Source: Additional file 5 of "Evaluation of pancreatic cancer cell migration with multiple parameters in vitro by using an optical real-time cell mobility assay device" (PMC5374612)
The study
The authors set up an assay for human pancreatic cancer cell lines in TAXIScan, a device in which cells are filmed through glass in a shallow horizontal micro-channel (about 10 µm deep) joining two compartments. They use it to test how cells respond to lysophosphatidic acid (LPA), a lipid mediator.

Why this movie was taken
To compare four lines under the same conditions. Panels, left to right, are labelled BxPC3, PANC1, AsPC1 and MiaPACA2. Detached cells were loaded in one compartment and lined up at the channel edge (bottom of each panel); 1 µL of LPA solution (1 µM) was added to the other compartment (by inference, the top) to form a gradient along the channel. The coverslip is coated with collagen I. Cells are unlabelled; no fluorescent marker is used. Images were taken every 5 min for 4 h at 37 °C; no clock is printed. Scale bar (black, upper right) 100 µm.

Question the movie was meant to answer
How do cells of each line behave in the channel with LPA on the opposite side, and do the lines differ in movement or shape?

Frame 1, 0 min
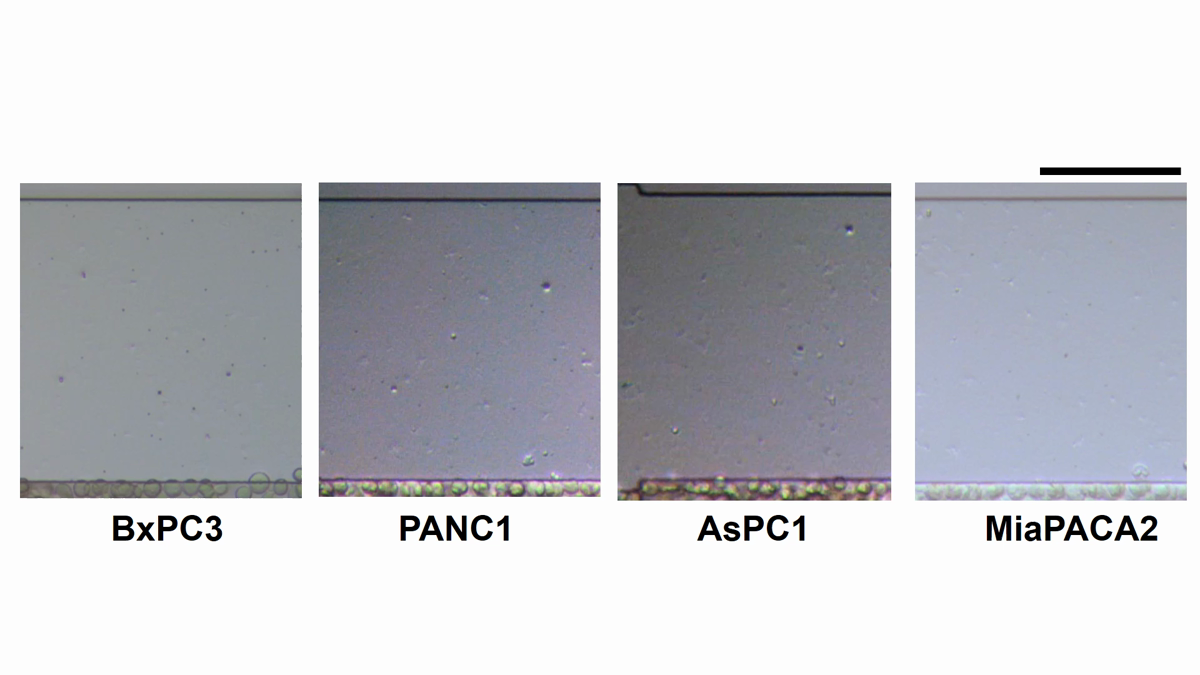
Four human pancreatic cancer lines are about to be tested for whether they can read an LPA gradient and crawl along it. In other work, LPA binds G protein-coupled receptors on such cells: Gi signalling promotes Rac-driven protrusion at the front, while G12/13 signalling through RhoA drives actomyosin contraction that pulls the rear forward. Integrins gripping the collagen I coat would supply traction. The lines could differ in receptor set, adhesion, contractility or cell-cell cohesion, so one gradient may produce different speeds and shapes. LPA should be highest at the far compartment, but the gradient itself is invisible here, and without an LPA-free panel, movement alone would not separate directed from random migration.

At the start, the cells of all four lines are packed along the entrance as rounded, refractile bodies, as expected of freshly detached cells that have not yet spread or polarised. They are roughly as wide as the channel is deep, so entry probably requires some flattening. The roughly 200 µm of collagen-coated channel ahead is essentially unoccupied; its scattered specks are mostly too small to be whole cells and are probably debris. A few bodies sit at or just past the edge, notably in BxPC3, but a single frame cannot show whether they crawled there or were placed during loading.

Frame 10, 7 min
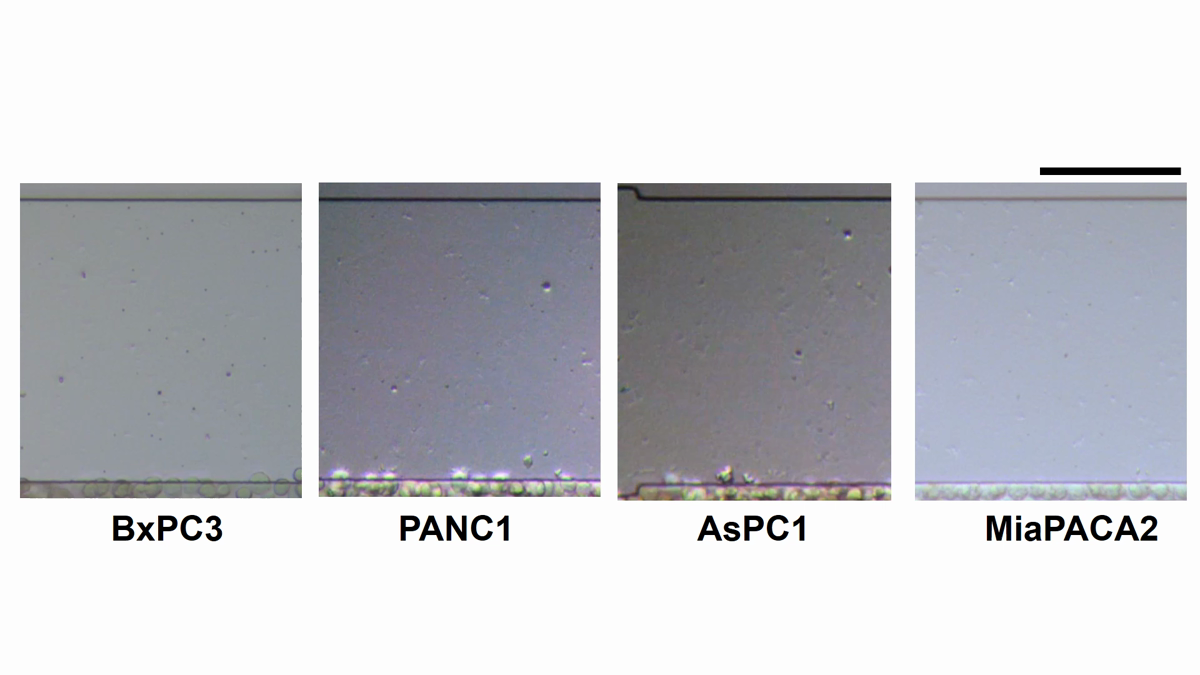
The front-row cells of PANC1, and a few in AsPC1, have begun to enter the channel. Several PANC1 cells now show bright, irregular material just beyond the edge, and in AsPC1 one rugged body and some smaller pieces lie there. These are probably early protrusions or blebs as cells squeeze into the shallow gap, driven by cortical contraction and new actin at the front. The change appears between two neighbouring frames, so its speed cannot be read.

Fluid movement could also explain part of it: several small specks have vanished from the AsPC1 channel, and a loose body near the MiaPACA2 edge has gone. Flow after adding LPA could have nudged cells forward, so this is not yet evidence of gradient sensing.

BxPC3 cells remain round, with some straddling the edge much as before, and MiaPACA2 cells stay rounded behind it. No cell in any line has visibly spread or elongated, so adhesion to collagen is probably still immature.

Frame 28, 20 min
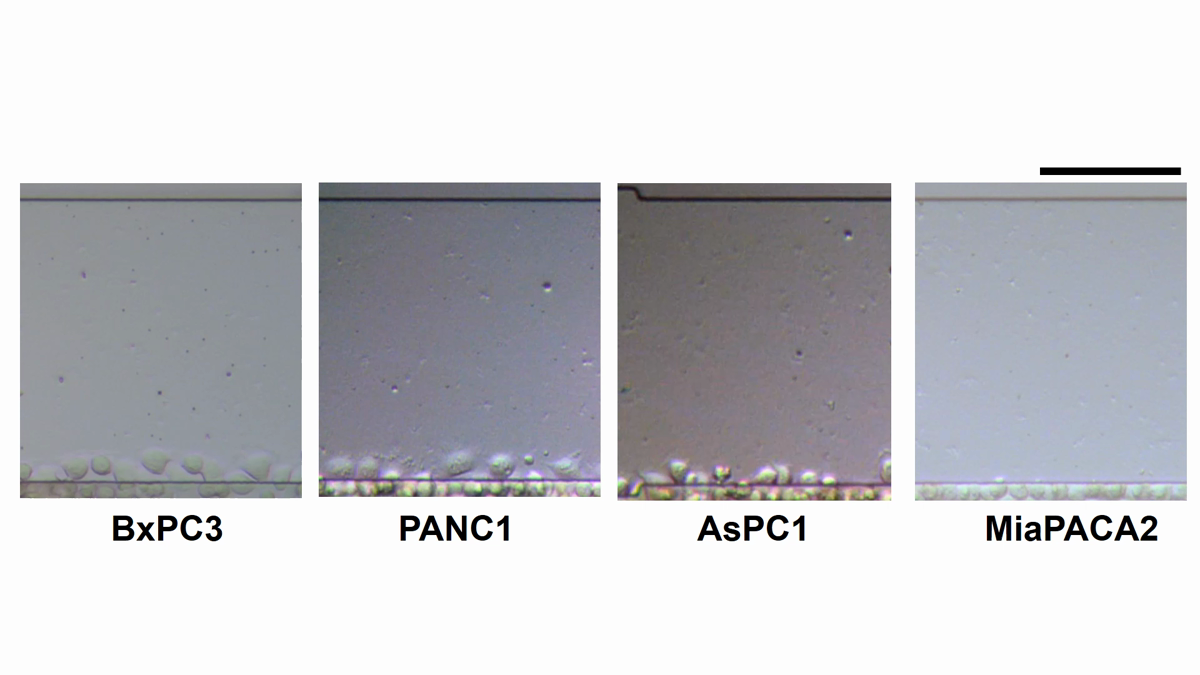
Cells of three lines are now actively squeezing into the channel, probably by pushing out actin-rich fronts, gripping collagen and contracting their cortex to fit the shallow gap. PANC1 and AsPC1 lead, with bodies protruding past the edge early in the interval. BxPC3 follows several minutes later, then advances quickly, and by 20 min a loose row of its cells lies about 15 µm in, roughly level with the PANC1 front. Many entrants look broader and paler than the packed cells behind, with thin margins in some PANC1 and BxPC3 cells, which fits flattening and early spreading.

The specks that stay put farther along the channels are probably stuck to the glass, so they do not test for flow. Drift alone would hardly flatten cells or start each one at a different time, though, so the flow I raised earlier is unlikely to explain this entry. Crowding from behind could still help, and entry alone does not show LPA sensing.

MiaPACA2 cells remain round behind the edge, apart from perhaps one small protrusion. Slower adhesion or a weaker LPA response could explain this delay.

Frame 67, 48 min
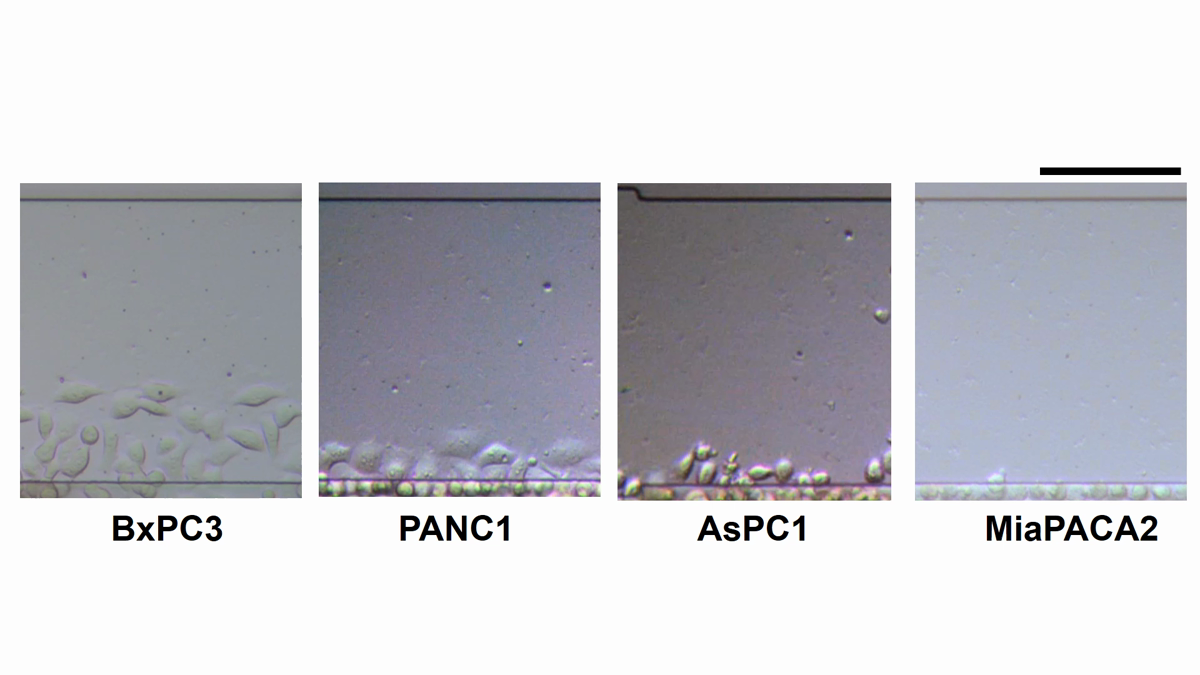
BxPC3 cells have shifted from entering the channel to sustained migration, and now clearly outpace the other lines. Their leading row advances about 45 µm in six imaging steps of 5 min, about 1.5 µm/min, while more cells fill in behind it. Many have become spindle-shaped or polygonal, and several leaders lie broadside to their travel, which suggests a wide, Rac-driven actin front pulling on collagen. Gaps between cells and the leaders' lengthening lead make simple pushing from behind less likely, but LPA sensing still needs a control.

PANC1 cells mainly spread: they flatten into broad, pale bodies but gain only about 10-15 µm, so adhesion without quick rear release may hold them back. AsPC1 cells stay compact and refractile; a few elongate and creep inward, the foremost to about 20 µm, probably with weaker spreading. The AsPC1 cell that appears mid-channel at the side of the view around 39 min did not crawl up from the visible edge.

In MiaPACA2, one cell now pushes past the edge while its neighbours remain round.

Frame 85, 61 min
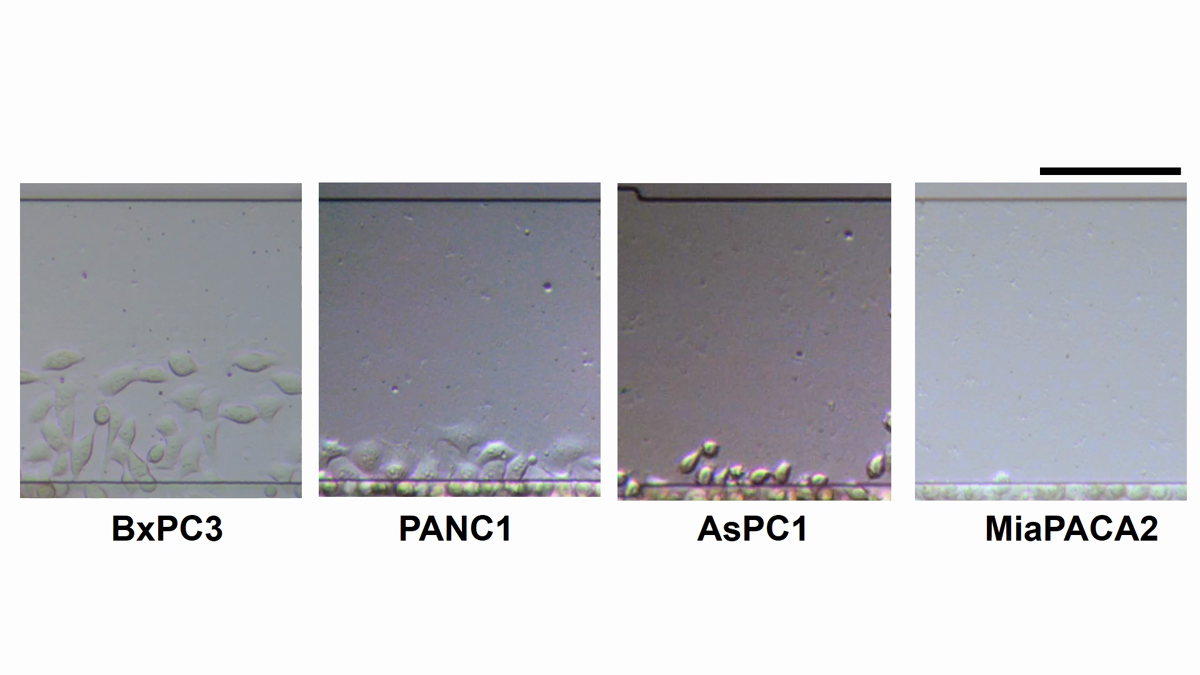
BxPC3 cells keep migrating at an unchanged pace: their leading row gains roughly 22-24 µm in three imaging steps, still about 1.5 µm/min. Such persistence suggests that front protrusion, collagen grip and rear release are now well coupled. Leaders still travel broadside, while many followers are stretched along the channel, probably with narrower fronts and trailing rears. Bare floor is opening behind the cells on one side, near the entrance, which further weakens pushing from behind as the motor. LPA guidance remains plausible but unproven.

PANC1 cells extend and reshape thin margins with almost no net advance, so they are protruding without moving their bodies. AsPC1 cells elongate, round up and shift relative to neighbours, yet remain compact and close to the entrance; the mid-channel AsPC1 cell slips out of view sideways. The lone MiaPACA2 entrant changes outline repeatedly but makes no clear progress, perhaps because its protrusions fail to gain stable adhesion.

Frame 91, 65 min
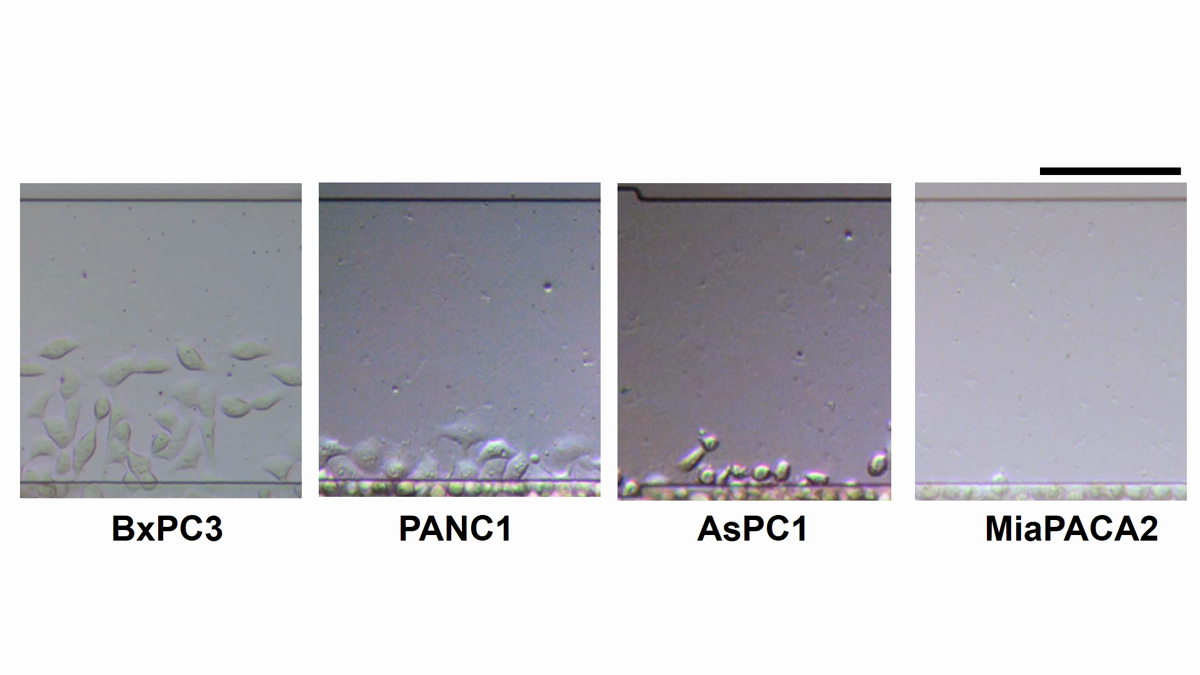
BxPC3 cells keep crawling, but individual leaders now steer as well as advance. Most of the leading row gains about 7-9 µm in this single imaging step, roughly 1.4-1.8 µm/min, so the pace holds. One leader swings from broadside toward the channel axis, probably as Rac-driven protrusion shifts to another part of its edge. Its neighbours stay broadside, so a shared gradient, if they sense it, does not impose one body orientation.

The foremost AsPC1 cell pushes a small, irregular protrusion toward the far side, as it has on and off since entering, while its body barely moves, and the elongated cell behind comes up against it. This could be a pressure-driven bleb or an actin-rich extension. Nearby AsPC1 cells round up or lengthen in place, consistent with active contraction but weak grip.

PANC1 cells only reshape their margins, and the MiaPACA2 entrant stays at the edge, so the ranking of the lines is unchanged.

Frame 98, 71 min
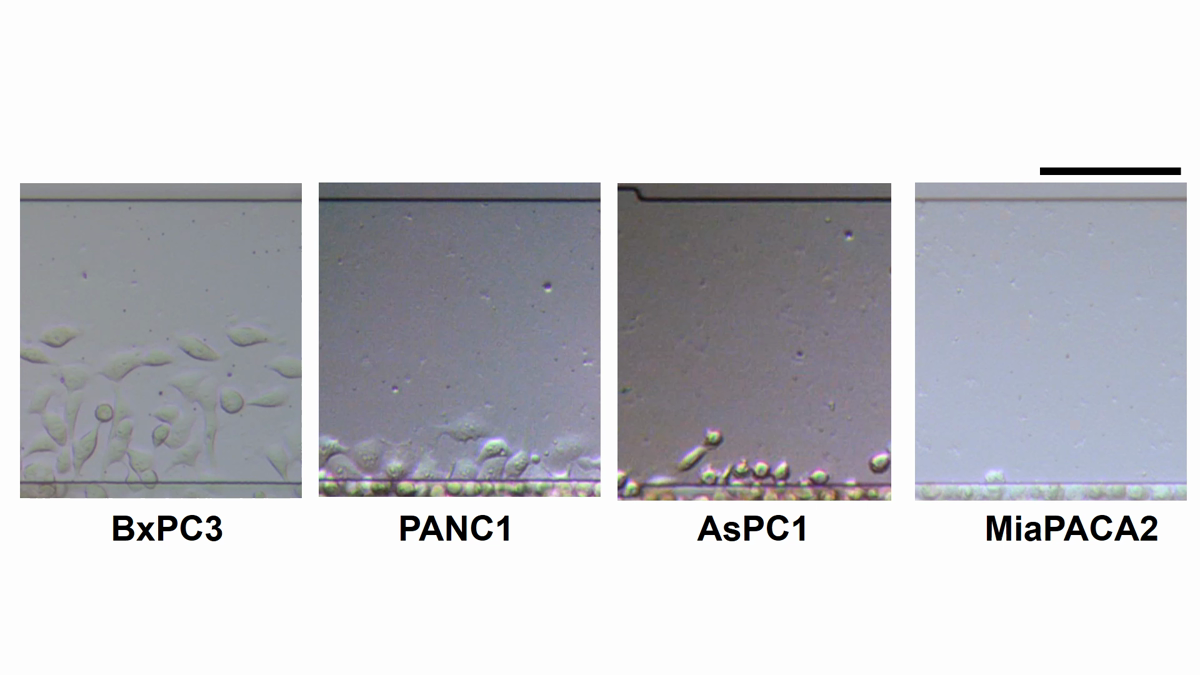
BxPC3 cells keep migrating while one cell just behind the front parts from the neighbour it abutted, pulls in its extensions and becomes smooth and round. This may be mitotic rounding, in which cells loosen their adhesions and stiffen the cortex, or a temporary contraction, perhaps RhoA-driven. A second round BxPC3 cell farther back is not newly rounded: it has been round or nearly so since before 40 min and is drawn along ahead of an elongated follower by a thin strand. Two leaders gain about 9-11 µm in this single imaging step, roughly 2 µm/min. The leader that had turned toward the channel axis swings back toward broadside and gains only about 4 µm, so its steering was transient and cost it ground.

The foremost AsPC1 cell has pulled back most of its small protrusion; its body is rounder and only a few micrometres farther in. Such quick loss fits a bleb or an unanchored extension. Another AsPC1 cell stretches low along the entrance, perhaps gaining adhesion.

The MiaPACA2 entrant becomes broader and lobed, exposing more of itself past the edge, but does not crawl away. One PANC1 cell, its rear now concave, edges a few micrometres ahead, while the others only reshape.

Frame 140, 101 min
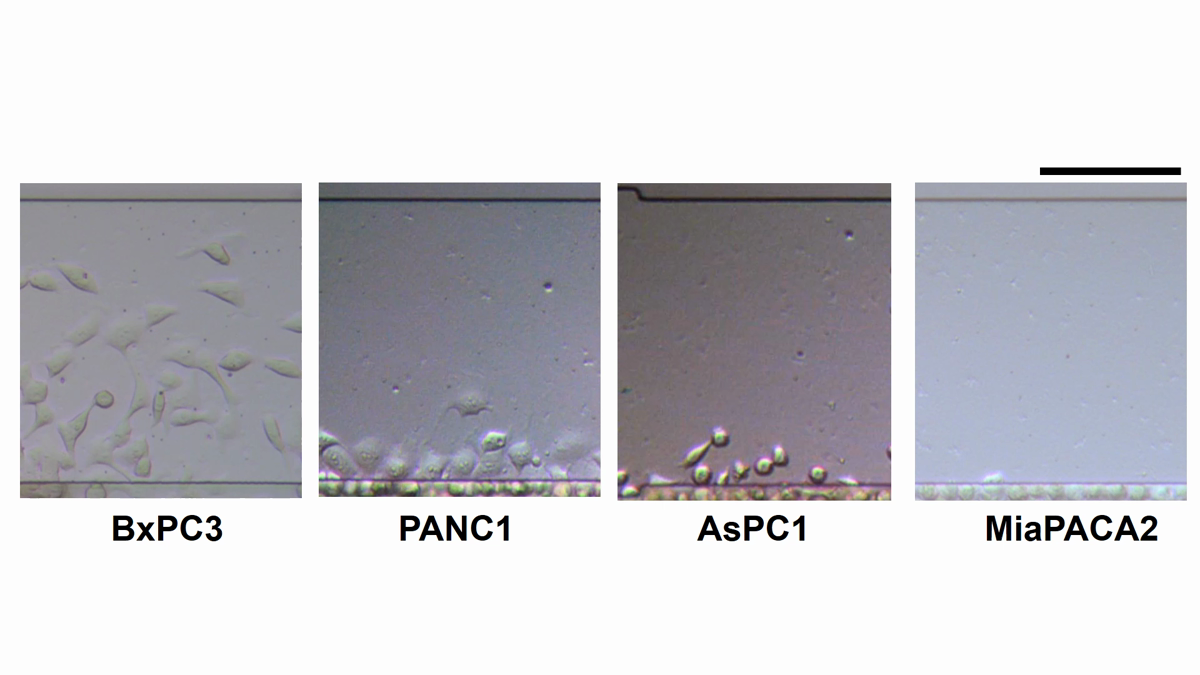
BxPC3 cells keep migrating persistently but now break from a loose row into individual crawlers. Their leaders advance roughly 40-60 µm in six imaging steps (about 1.4-2 µm/min), and two drift sideways into single file instead of holding ranks, suggesting weak cohesion at the front. Several followers have drawn-out tails, probably because the front pulls forward before rear adhesions release. The cell that rounded last time flattens again within one imaging step and crawls on as a single lemon-shaped cell, so it contracted briefly and did not divide. The tethered round cell stays round, dragged or crawling ahead of its elongated partner.

One PANC1 cell now breaks the line's stall, moving its broad, ruffled body roughly 15-20 µm farther in (about 0.6 µm/min) and trailing thin extensions toward its neighbours. Most others stay spread near the entrance, so PANC1 can crawl, but slowly.

AsPC1 cells still elongate, round up and shuffle, with little gain at the front. The MiaPACA2 entrant briefly bulges inward until most of its body lies past the edge, then settles back low along it, again failing to turn protrusion into travel.

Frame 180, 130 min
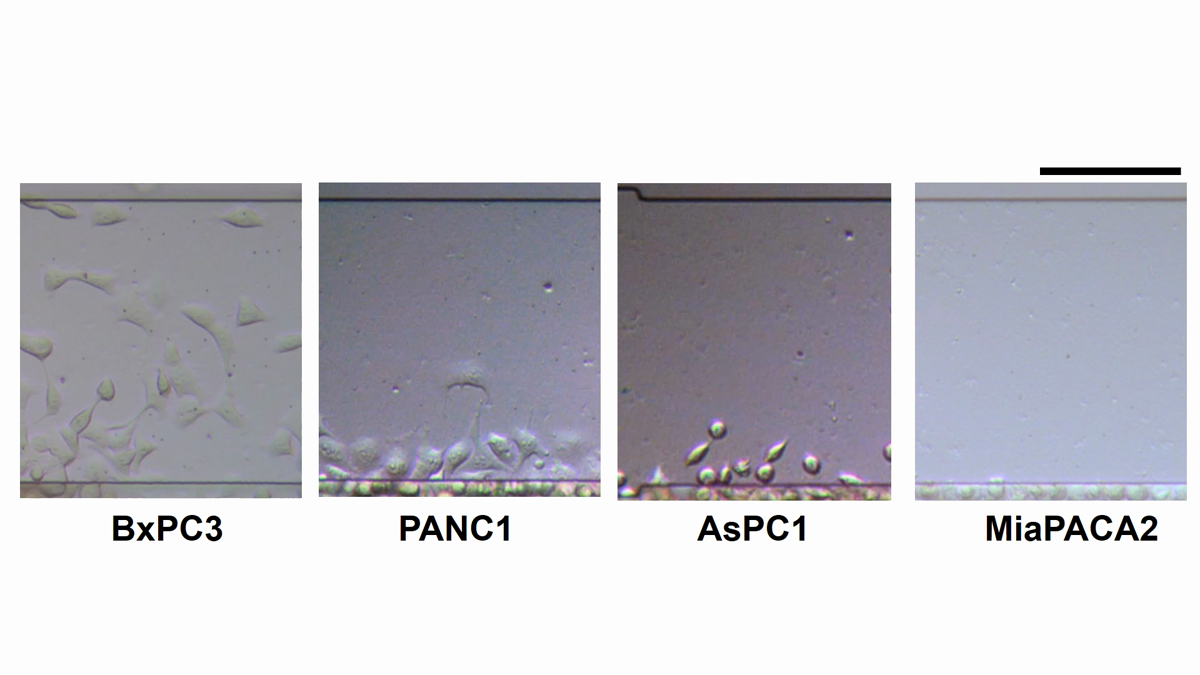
The fastest BxPC3 cells are now completing the crossing. One leader stretches along the channel at about 2 µm/min, bridges the far edge around 112 min with its tail still about 30 µm behind, and has pulled wholly into the LPA compartment by the next image. Others gain roughly 43-53 µm in seven imaging steps (about 1.2-1.5 µm/min) and close on that edge. Keeping this pace most of the way suggests that front protrusion and rear release stay coupled. Arrival at the LPA side fits guidance, but persistent crawling into empty space could also achieve it. The tethered round BxPC3 cell still shows no division.

The PANC1 scout gains nearly 20 µm more, at about 0.5 µm/min. It becomes a broad crescent with a concave rear, as expected of a wide actin front with contraction behind, and its own thin tail shortens. A follower below meanwhile turns triangular and sends a straight, narrow extension up toward the scout, while other followers become pointed.

The foremost AsPC1 cells lengthen or stay round with only a few micrometres' gain. The MiaPACA2 entrant bulges again, then largely withdraws by 130 min, consistent with weak anchorage.

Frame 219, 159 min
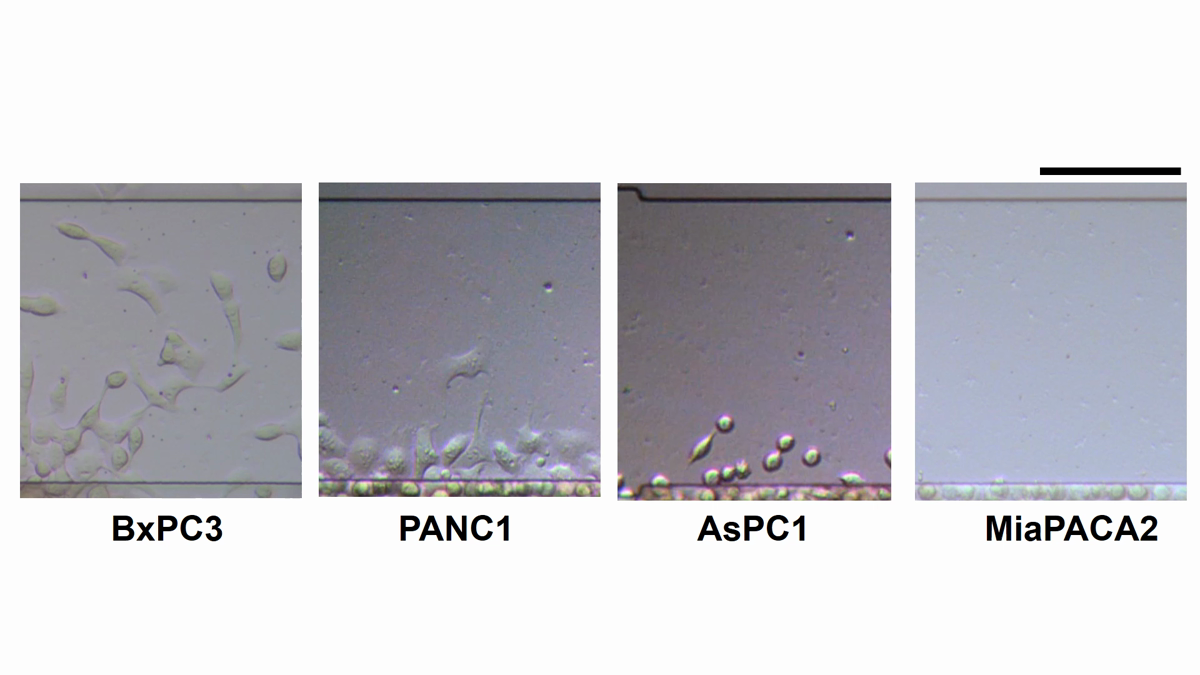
BxPC3 cells finish the first wave of crossing: the three cells at the far edge slip into the LPA compartment, and followers take over the lead. These advance at about 1-1.3 µm/min at best (some 30-38 µm in six imaging steps), and another by little more than 20 µm. The modest slowdown could mean the gradient has flattened or LPA receptors have desensitised, or simply that the fastest cells went first. In other work, pancreatic cancer cells also break LPA down (PMC6863394), so early cells might leave less signal for those behind. Two of the new leaders turn more along the channel axis, one near the side of the view shifts repeatedly between round and oval as it travels, and cells nearer the entrance stay linked by thin extensions.

The PANC1 scout gains only about 7 µm, and its crescent becomes ragged and lopsided, as if its broad front no longer pulls evenly. The triangular follower's extension still points up toward the scout's rear, but a gap now opens between them.

In AsPC1, one spindle rounds up and another lengthens behind the foremost cell; gains stay within about 5 µm. The MiaPACA2 entrant swells inward around 140-144 min, then shrinks back, repeating its unanchored cycle.

